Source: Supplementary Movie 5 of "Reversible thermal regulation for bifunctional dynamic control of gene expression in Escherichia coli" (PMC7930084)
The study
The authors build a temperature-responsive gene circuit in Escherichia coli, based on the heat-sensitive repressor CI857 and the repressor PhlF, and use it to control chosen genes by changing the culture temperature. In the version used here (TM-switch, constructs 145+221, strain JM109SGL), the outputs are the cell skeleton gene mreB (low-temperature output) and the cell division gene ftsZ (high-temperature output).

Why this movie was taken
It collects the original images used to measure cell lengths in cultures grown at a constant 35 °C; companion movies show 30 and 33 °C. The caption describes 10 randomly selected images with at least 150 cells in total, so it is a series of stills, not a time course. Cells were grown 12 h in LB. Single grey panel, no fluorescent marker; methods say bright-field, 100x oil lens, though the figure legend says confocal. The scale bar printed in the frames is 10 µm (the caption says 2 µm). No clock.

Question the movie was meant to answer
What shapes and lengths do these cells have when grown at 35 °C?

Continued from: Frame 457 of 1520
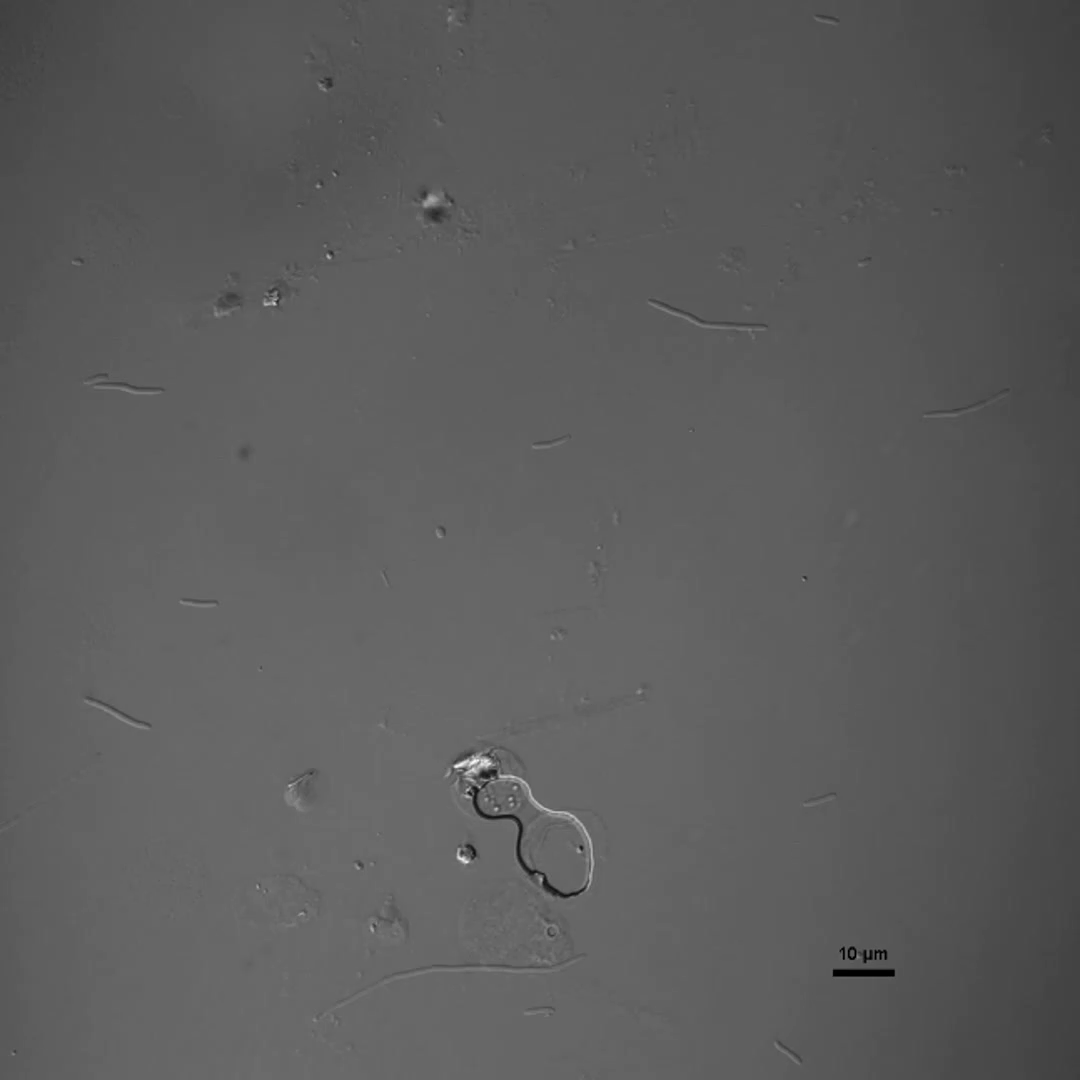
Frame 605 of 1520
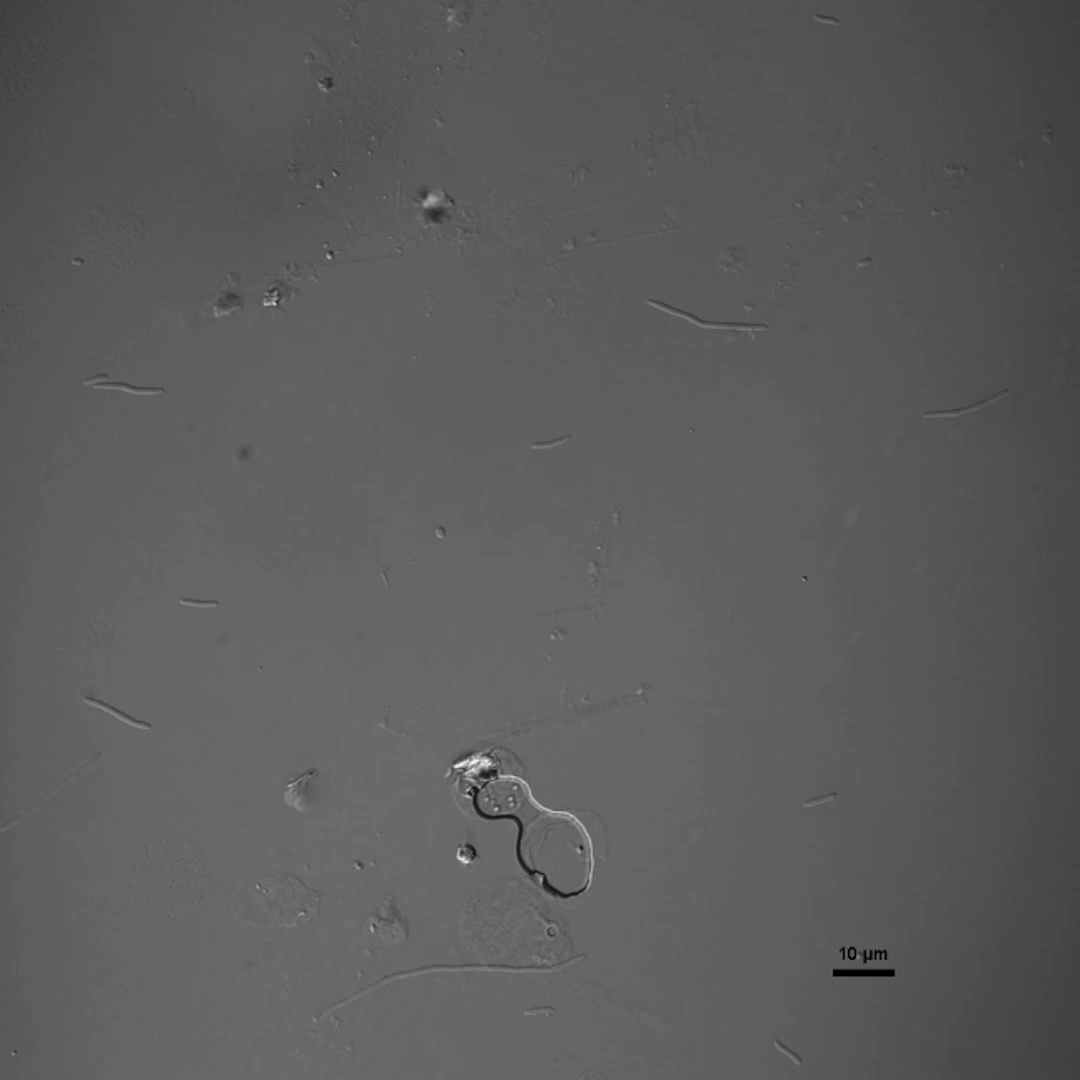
The cells did not grow, divide or lyse here, because this is still the same photograph: every rod, bend and cell end stays in place. The lobed droplet is also unchanged, though a still cannot show whether it is inert.

Faint tracks that sharpen with the video encoding do bear on division. One runs about 28 µm away from the debris cluster, and another, about 20 µm, reaches the edge of the field. They resemble the granular tracks beside earlier filaments and may be long cells that lost their contents, although out-of-focus filaments or slide residue could look similar. The track by the debris looks broader than an intact rod, which would suit a flattened envelope or two cells side by side.

If these are remains of filaments, my earlier reading that most cells here kept division near pace with elongation applies only to intact cells. Measuring only those could then underestimate how often division lagged.

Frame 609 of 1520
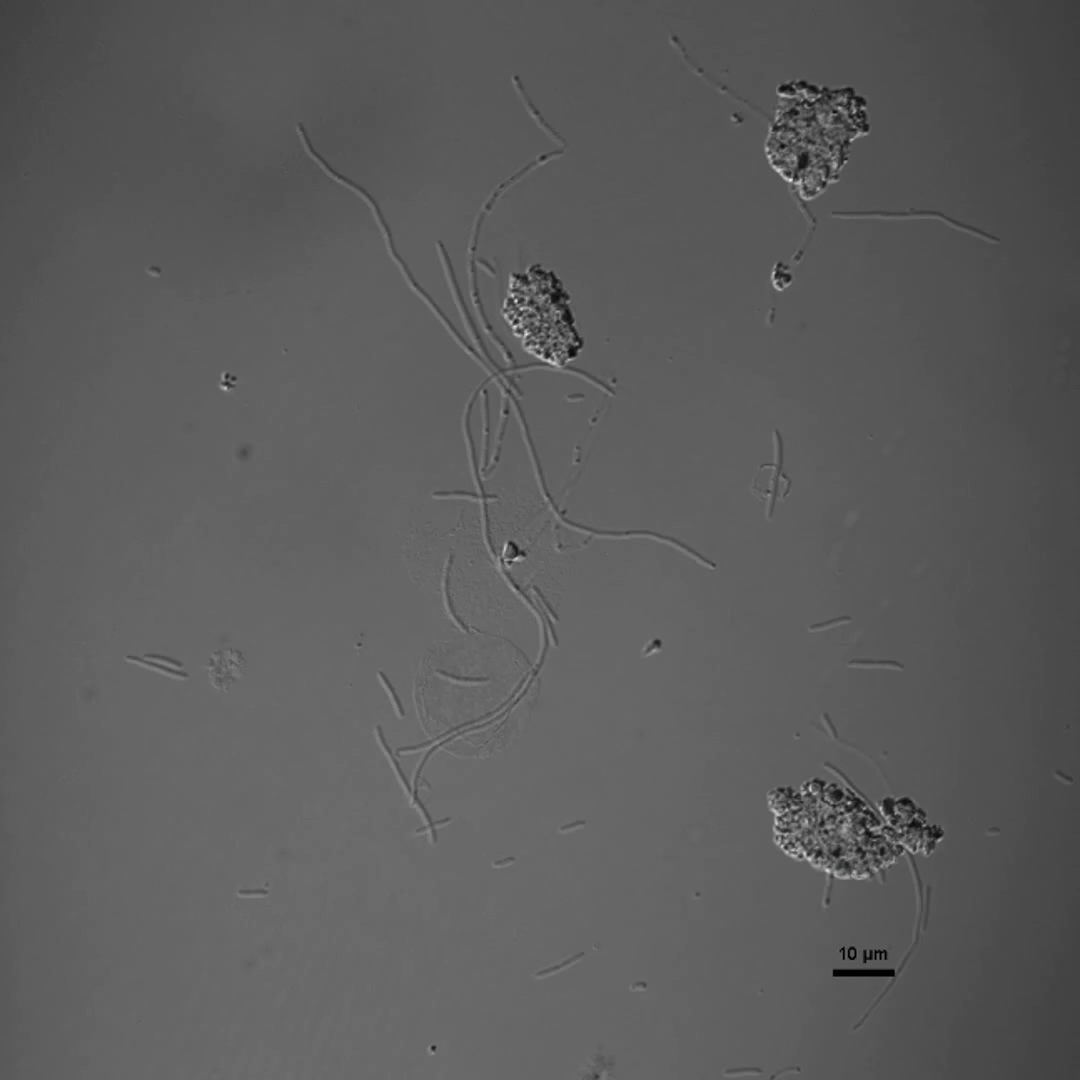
In this new field from the same 35 °C culture, elongation has again outrun cell separation, over a wide range. Separate rods measure about 4–10 µm, others about 13–20 µm, and one reaches about 28 µm. Two smooth filaments in the tangle each trace for roughly 100 µm, although crossings could hide where one cell ends and another begins. The intermediate lengths again favour a graded delay in division, probably from uneven circuit output.

The spotted filaments seem to be in poorer condition than their smooth neighbours. One, about 55 µm long, carries dark granules and bends sharply; another, emerging below the upper granular aggregate, is thin and broken into segments. They look intermediate between intact filaments and rows of granules, so these spots are more likely condensed contents or inclusions than septa, though that sequence is inferred from different cells.

Filaments also meet the large granular aggregates, perhaps by sticking to debris; bright-field cannot show whether those contain dead cells.

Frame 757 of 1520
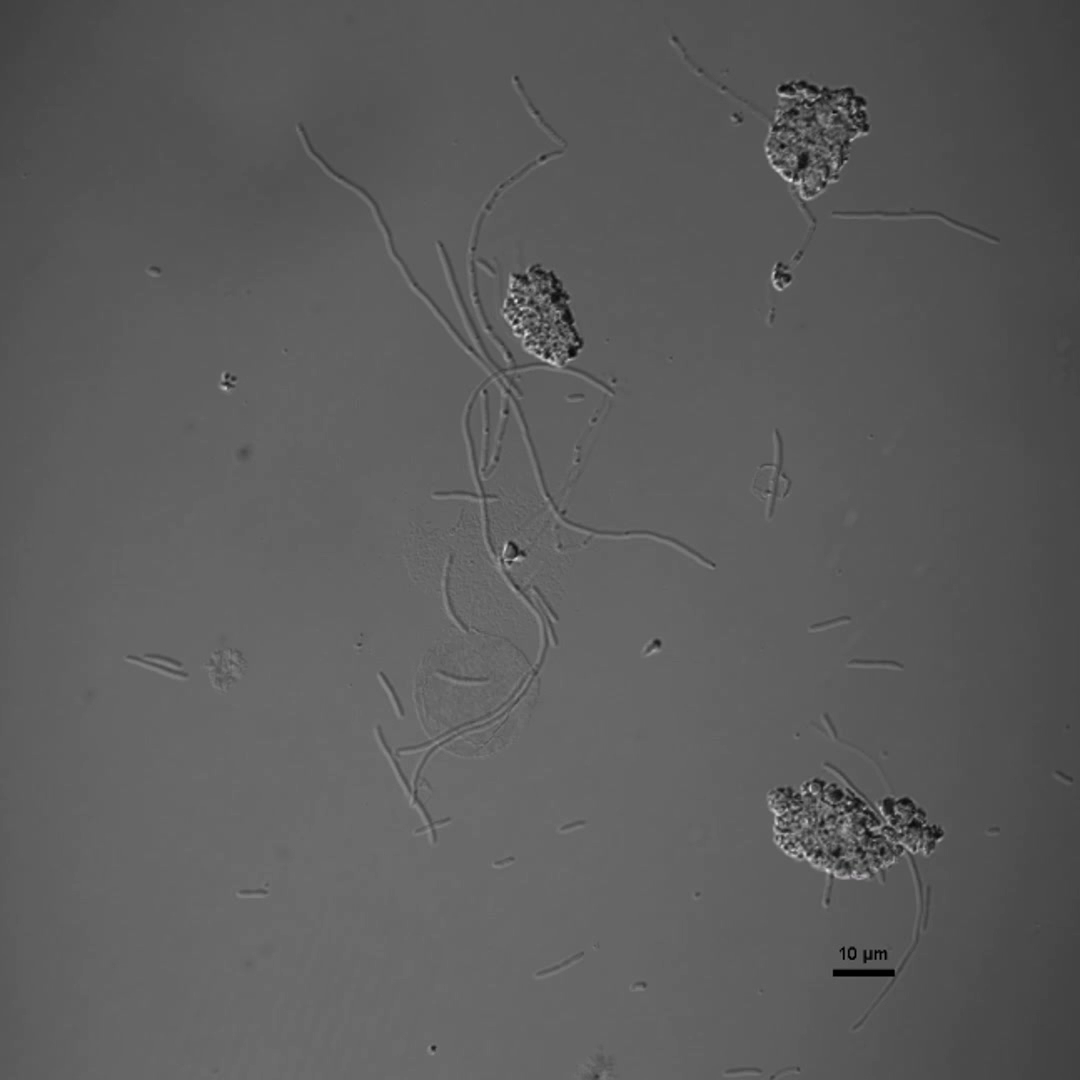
No cell grew, divided or emptied here. This is still the same photograph, with every filament, rod and granule in place, so it gives no rates.

As the video encoding sharpens, one row of granules beside the central tangle gains a faint outline about as wide as a rod, running roughly 20 µm. That supports reading these tracks as emptied cells: the stiff peptidoglycan wall probably kept the tube's shape after most of the cytoplasm was lost, leaving condensed clumps inside.

The track meets the tip of a smooth looping filament at a sharp angle. If they were once one chain, a completed septum could have protected the intact cell while its neighbour emptied, as suggested for the fan of filaments earlier. A chance contact would look the same. Granule rows may therefore be former cells that lengths measured only on intact cells would miss, though the cause of their failure remains unknown.

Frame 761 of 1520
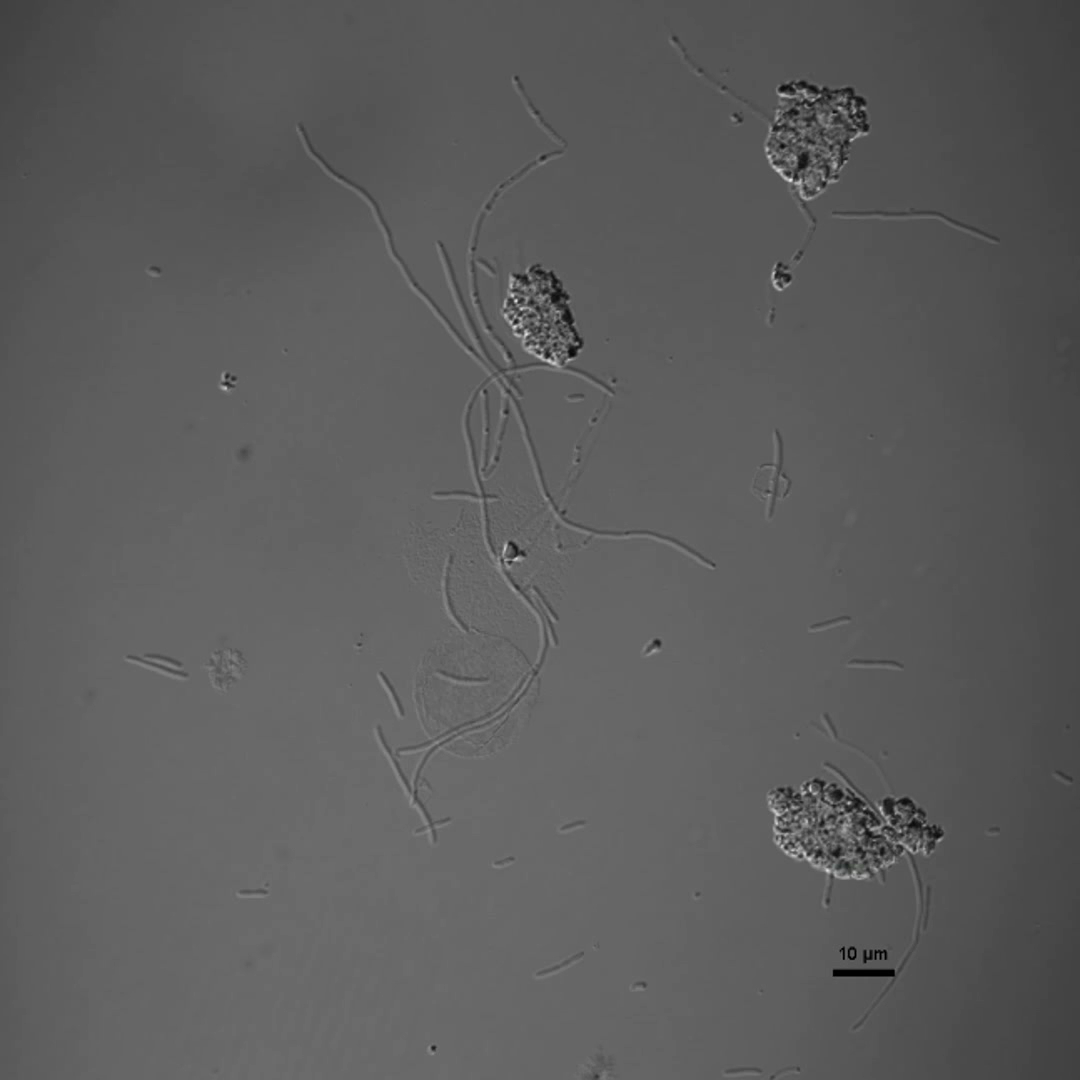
The cells did not grow, divide or lose contents here: this is still the same photograph, with every rod, filament and granule row in place, so it says nothing about rates.

One of the two roughly 100 µm filaments is less uniform than I described. It carries a small dark mark about 15 µm from the end that reaches away from the tangle, and the wall keeps its normal width on both sides. If this is a septum, the division machinery assembled near one end while the rest stayed undivided. In other work, long E. coli filaments often resume division away from their middle, releasing shorter cells, which could help produce the intermediate lengths seen here. A surface particle or inclusion would look the same.

The nearby cell of about 14 µm crosses a thin ring and appears slightly offset there. It could be two end-to-end daughters or one cell bulging at its middle, but residue lying across an intact rod is at least as likely.

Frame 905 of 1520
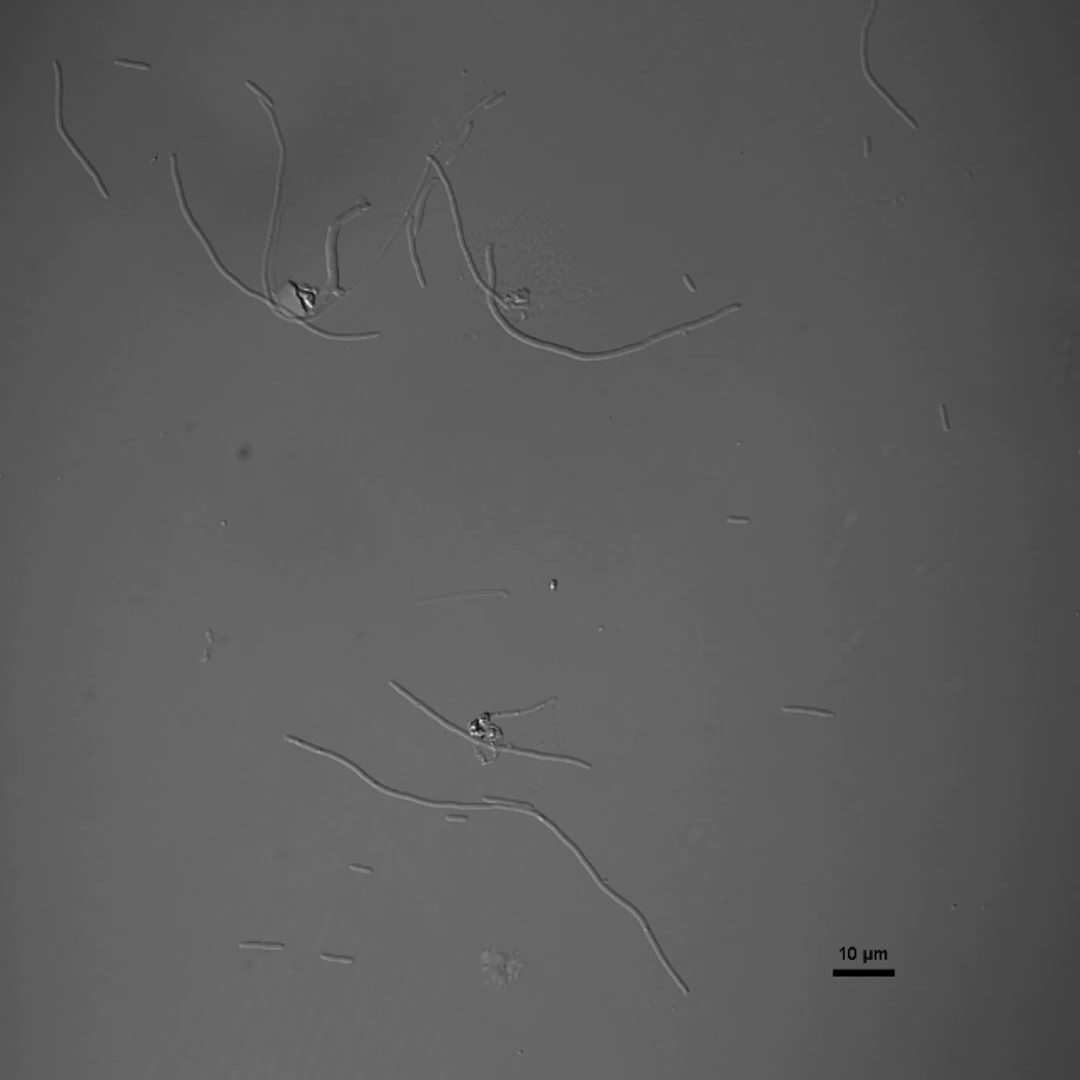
In this sixth field of the 35 °C culture, division is running efficiently in some cells while failing in others. About a dozen separate rods measure roughly 3–8 µm, so septation clearly works in them. After 12 h in LB, nutrient depletion may also have shortened them, as E. coli approaching stationary phase often divides at smaller sizes. The longer cells trace to about 24, 34, 35, 48, 69 and 81 µm. Few intact cells lie between 8 and 24 µm, but a pale rod-wide outline of about 14 µm does, and earlier fields held many such cells, so the sparse middle is probably chance in a small sample.

The 69 µm filament is smooth, and the 81 µm one is nearly so, with a dark mark at the bend beside an attached rod that could be a septum or an inclusion. The pale outline lies in a direction where intact rods here stand out strongly, yet has only about a quarter of their contrast and no granules. It looks like an emptied cell, as may the faint tracks in the upper group, suggesting that granules need not persist after contents are lost. Once this field appears, nothing grows, divides or lyses.

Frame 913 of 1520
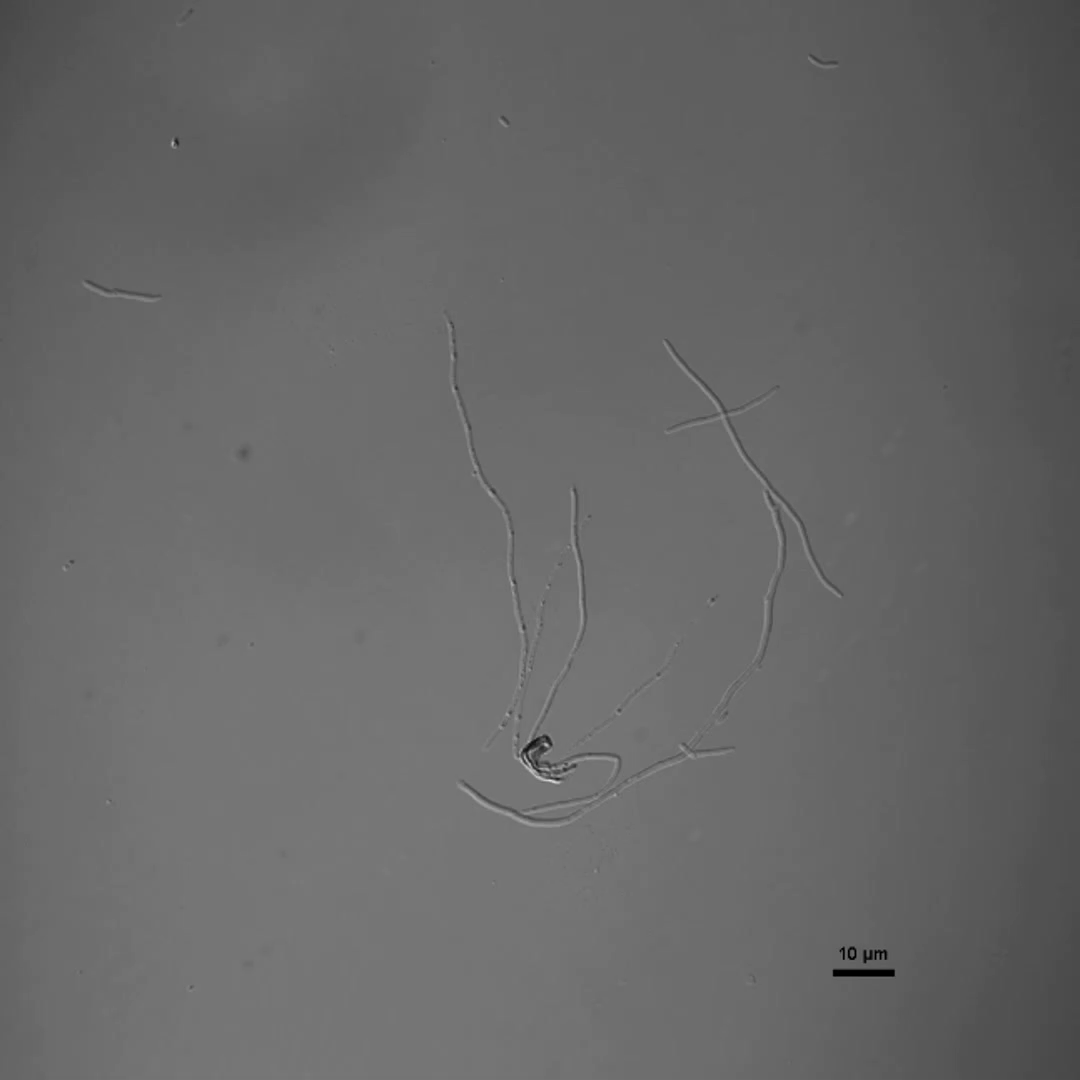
In this seventh field of the 35 °C culture, separation again lags far behind elongation. One intact, smooth filament reaches about 50 µm and another about 42 µm, with its far end hidden in the aggregate. Only one clear rod is about 5 µm long. Separate cells of roughly 13 and 20 µm fill the middle of the range that was sparse in the previous field, so a graded delay in division remains likely.

The spotted filament on the other side of the aggregate's fan speaks to cell loss. It is solid but increasingly granular along its length, and where it meets a granule row, both onward paths are broken clumps. That is probably cytoplasm condensing progressively within one cell envelope, although the crossing hides which path belongs to which cell.

The outer arc has several offsets and kinks, and the 13 µm cell bends about 5 µm from one end. These could be joints between daughters that have not separated, or bends or damage.

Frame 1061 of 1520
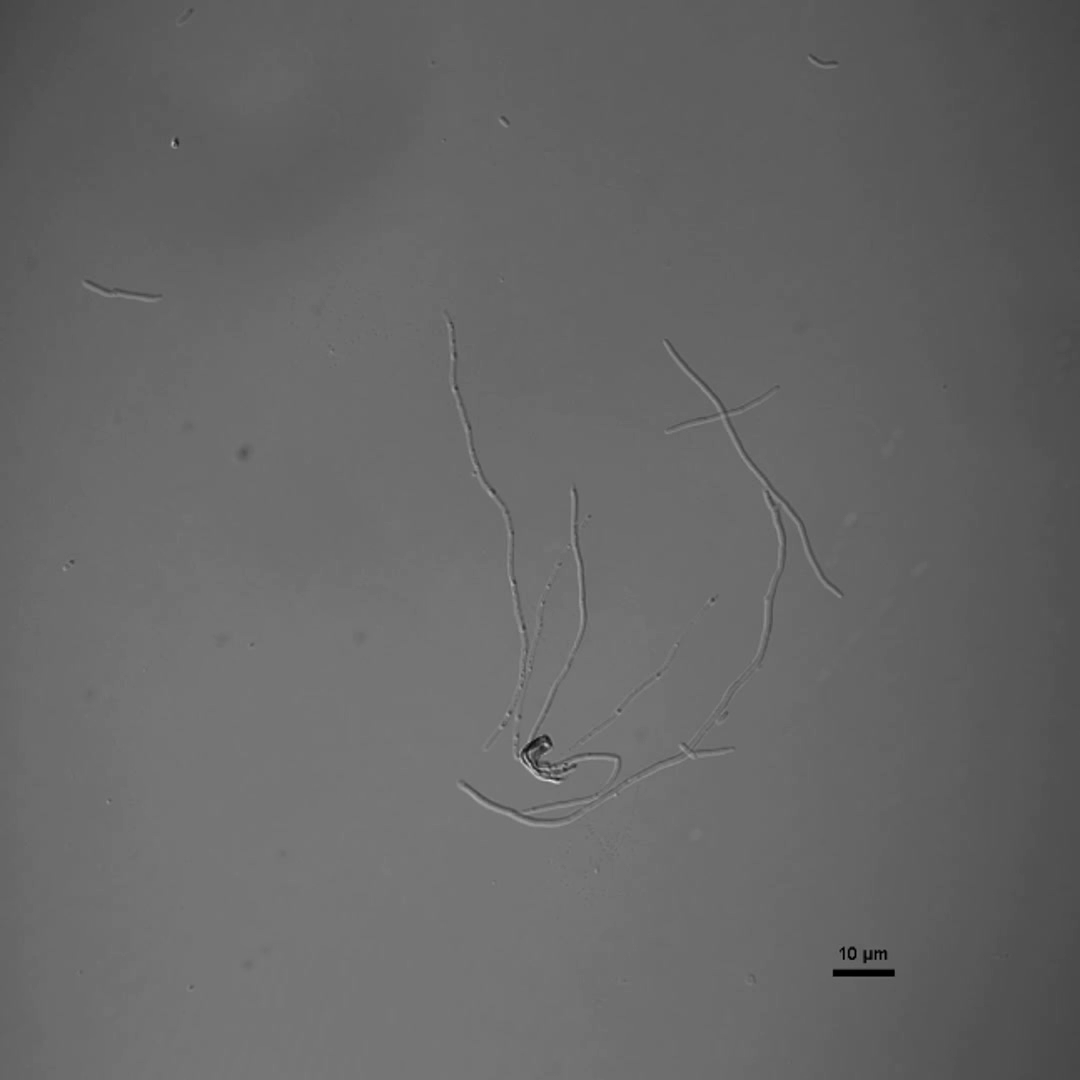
The cells did not grow, divide or empty here: this is still the same photograph, with every filament and granule row in place.

As the video encoding sharpens, the outer arc can be followed through a paler stretch of about 17 µm, from a kink down to the T-shaped crossing. The cell wall keeps about the same overall width there, and the paling coincides with the arc turning into the direction where this shaded contrast is weakest; intact filaments elsewhere dim to a similar degree when they lie that way. Loss of cytoplasm is therefore not needed to explain it. One edge of the solid filament does stop at a small nub near the kink, and the outline beyond it looks doubled. That could be the pole of one cell with another lying against it, so a joint between daughters or two overlapping cells are both possible, as is a simple bend.

The granule row leaving the aggregate now shows a faint line reaching its outermost granule, about 34 µm in all. Its granules therefore probably belonged to one long cell or chain rather than to scattered fragments.

